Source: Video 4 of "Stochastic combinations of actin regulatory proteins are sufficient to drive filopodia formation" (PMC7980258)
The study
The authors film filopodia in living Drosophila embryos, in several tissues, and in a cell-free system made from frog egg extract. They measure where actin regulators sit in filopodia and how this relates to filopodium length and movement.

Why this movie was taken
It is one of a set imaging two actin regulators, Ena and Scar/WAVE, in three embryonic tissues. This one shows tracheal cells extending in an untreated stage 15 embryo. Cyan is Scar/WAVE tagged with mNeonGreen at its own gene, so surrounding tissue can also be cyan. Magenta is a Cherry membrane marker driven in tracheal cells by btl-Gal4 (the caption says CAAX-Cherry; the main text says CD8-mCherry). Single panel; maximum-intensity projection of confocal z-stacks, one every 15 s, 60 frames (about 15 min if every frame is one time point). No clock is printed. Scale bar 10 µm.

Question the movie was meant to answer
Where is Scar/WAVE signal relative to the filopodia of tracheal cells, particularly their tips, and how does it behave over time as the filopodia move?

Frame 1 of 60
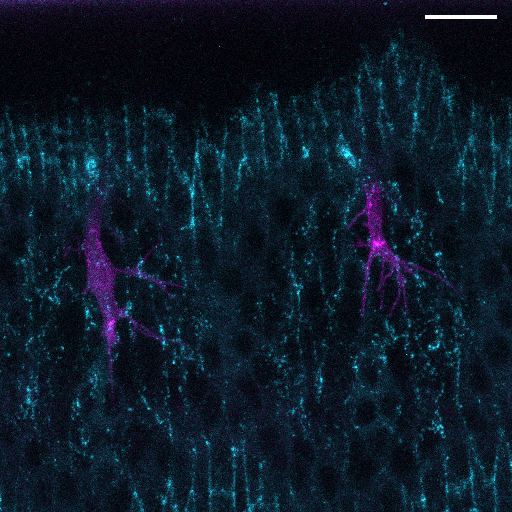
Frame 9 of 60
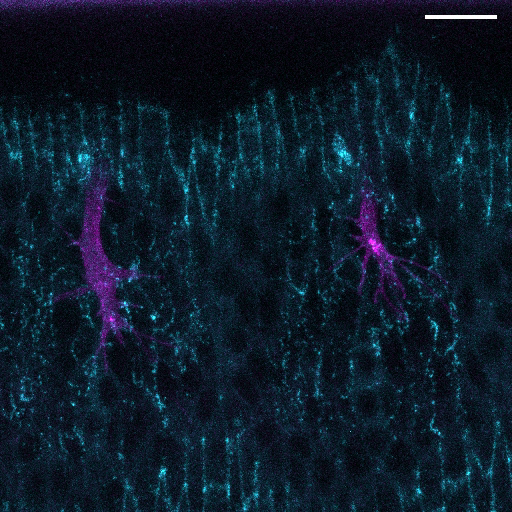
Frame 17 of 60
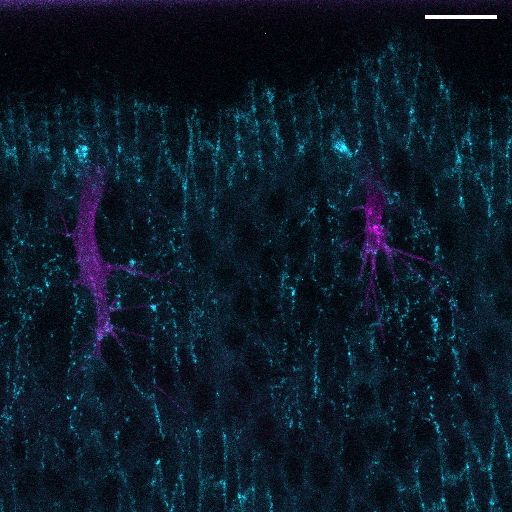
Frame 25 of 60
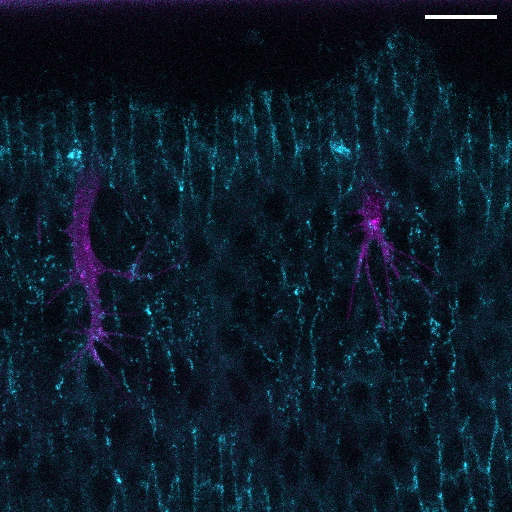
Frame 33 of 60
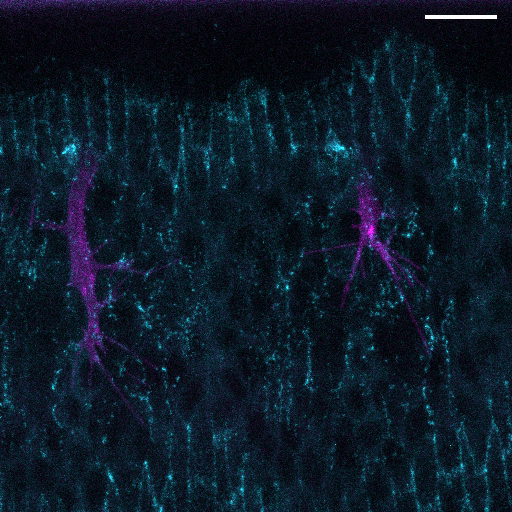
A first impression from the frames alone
One Scar/WAVE-rich site outlives and re-seeds successive filopodia. The frames show a Scar/WAVE patch on the same arm through forking (1-2), shortening (9-11), re-forking (17-29), smoothing into a single filopodium (about 38-41), retraction to a stub (44-48) and a new multi-branched base (53-60). The filopodia turn over in a minute or two, while the patch lasts most of 15 min. Scar/WAVE activates Arp2/3 in other systems. I infer a semi-permanent nucleation site that gives the cell local memory of where to protrude. An adhesion that holds the arm in place and recruits Scar/WAVE is an alternative.

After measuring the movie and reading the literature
Lasting Scar/WAVE patch beside a tracheal cell's arm
On one side arm of one fly tracheal cell, a bright Scar/WAVE patch lasts about 15 minutes and moves with the arm while thin protrusions come and go, but only 2 of 8 automatically detected new protrusions started at it, as expected by chance.

One tracheal cell in this movie carries a side arm with a bright Scar/WAVE patch on or next to it. The patch is real and lasts all 60 frames, about 15 min, at two to three times local background. Thin prongs around it grow and shrink.

The claim that it seeds those prongs does not hold up. Of eight births detected automatically on the arm, two lay within 10 px of the patch, where arm length alone predicts 2.2 (P = 0.70). The detector missed births at frames 28 and 57-58; adding three at the patch gives 5 of 11 (P = 0.17), and that addition favours the claim. Eight events cannot exclude a modest preference. Patch brightness does not rise before tips appear nearby. The busiest re-branching, frames 47-56, starts 4-5 µm away at the arm root and from a broad sheet, while the patch sits at the tip of the stub. On the other side, by eye, the upper prong returns through the patch at frames 19-20, and a prong and a fork appear there at 28 and 57-58. Across both cells, birth bases are slightly cyan-rich one frame earlier (0.60 against 0.51), but that comparison is not clean and weakens for longer protrusions.

Whose patch is it? The tag is in every cell, and many bright spots away from tracheal membrane are as durable. In frames 7-18 the patch lies about 1 µm off the arm, in a gap with little tracheal membrane. However, its step-by-step vertical motion follows the arm better than any of 12 durable off-tracheal spots (0.54; controls mean 0.18, maximum 0.37). Horizontal motion is not distinctive, and the controls lie farther away. This favours physical coupling to the arm over chance overlap, but it does not say whether the protein is in the tracheal cell or in a neighbour touching it.

My reading, for this one arm, is a lasting Scar-rich node or contact site that moves with the arm. Nucleation, adhesion and memory are untested. The paper analyses filopodium tips; Fig. 1I has unmarked cyan near a forked base but the text read does not discuss it. Nearest known are actin blobs that prefigure dendrite branches in fly neurons (PMC6168249) and WAVE-dependent swellings in worm dendrites (PMC8290545), both better supported. No second Scar/tracheal movie was available. Unprojected stacks, or Scar tagged only in tracheal cells, would settle which cell owns the patch.

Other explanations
1. Neighbour's cyan merely overlapping the arm in projection, about 25%. For: the tag is in all cells. Off-tracheal pixels are as bright (99th percentile green 59-70 off, 58-65 on tracheal mask) and off-tracheal spots are durable: of 80 bright interior start points (duplicates not removed) the median spent 72% of frames above 50 and a quarter at least 90%; 9 had a higher mean than this patch, one of them a start point on the patch itself. The offset in frames 7-18. Against: co-motion in y above 12 of 12 controls and shape-following in frames 23-51.
2. Semi-permanent nucleation site with local memory (first reader), about 10%. For: three returns by eye. Across both cells, birth bases have a mean cyan percentile of 0.60 one frame earlier against a shift null of 0.514 +/- 0.033 (n=56), weakening to 0.582 against 0.505 +/- 0.058 (n=35, longer protrusions). Against: 2 of 8 arm births at the patch; 2 of 33 left-cell births within 10 px (6% against 3.7% of the outline); the burst of frames 47-56 starts 4-5 µm away; intensity does not lead.
3. Adhesion that holds the arm and recruits Scar, about 5% as a separate account. It fits the coupling and the stub tip; no adhesion marker was imaged.
Display scaling, bleaching or splicing: no sign.

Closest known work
Nearest: PMC6168249 (opened): F-actin blobs in Drosophila dendrites stall where branches then emerge (83% of new branches with LifeAct). Same: a local actin-related mark at branch sites. Differs: actin in neurons, mobile blobs, measured lead time. Left as new: a tagged endogenous Scar patch lasting 15 min at one tracheal arm, with no demonstrated lead over births.
PMC8290545 (opened): WAVE-complex-dependent swellings on C. elegans dendrites give rise to filopodia. Same: WAVE and a local site producing filopodia. Differs: neuron, mutants tested, swelling 1-2 min before a branch.
PMC5651867 (opened): Arp2/3 and integrin at filopodial tips precede a second extension. Differs: myosin X induced, cultured cells, at tips.
PMC2639383 (abstract only): Arp2/3 puncta in filopodia of spreading cells.
PMC12516318 (abstract only): Spire burst at new dendrite branch sites.

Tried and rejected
The first whole-pixel background registration drifted in y; the sub-pixel version's y sum (-33 px) also looks unreliable, so only x drift and per-step correlations are used. The background-subtracted co-motion of a check (0.50) shares the subtracted term, so it was replaced by the control-spot test without subtraction. Proximity along the whole left-cell outline (2 of 33) is too coarse and is reported but not relied on. The cell-wide cyan enrichment at birth bases is not taken as proof: bases lie on membrane that may carry its own Scar or colour bleed, while the shift null samples tissue. With the stricter length cut only 1 of 5 arm births lies within 15 px. The overlay in a check plotted points outside its crop; only the coordinates were used.

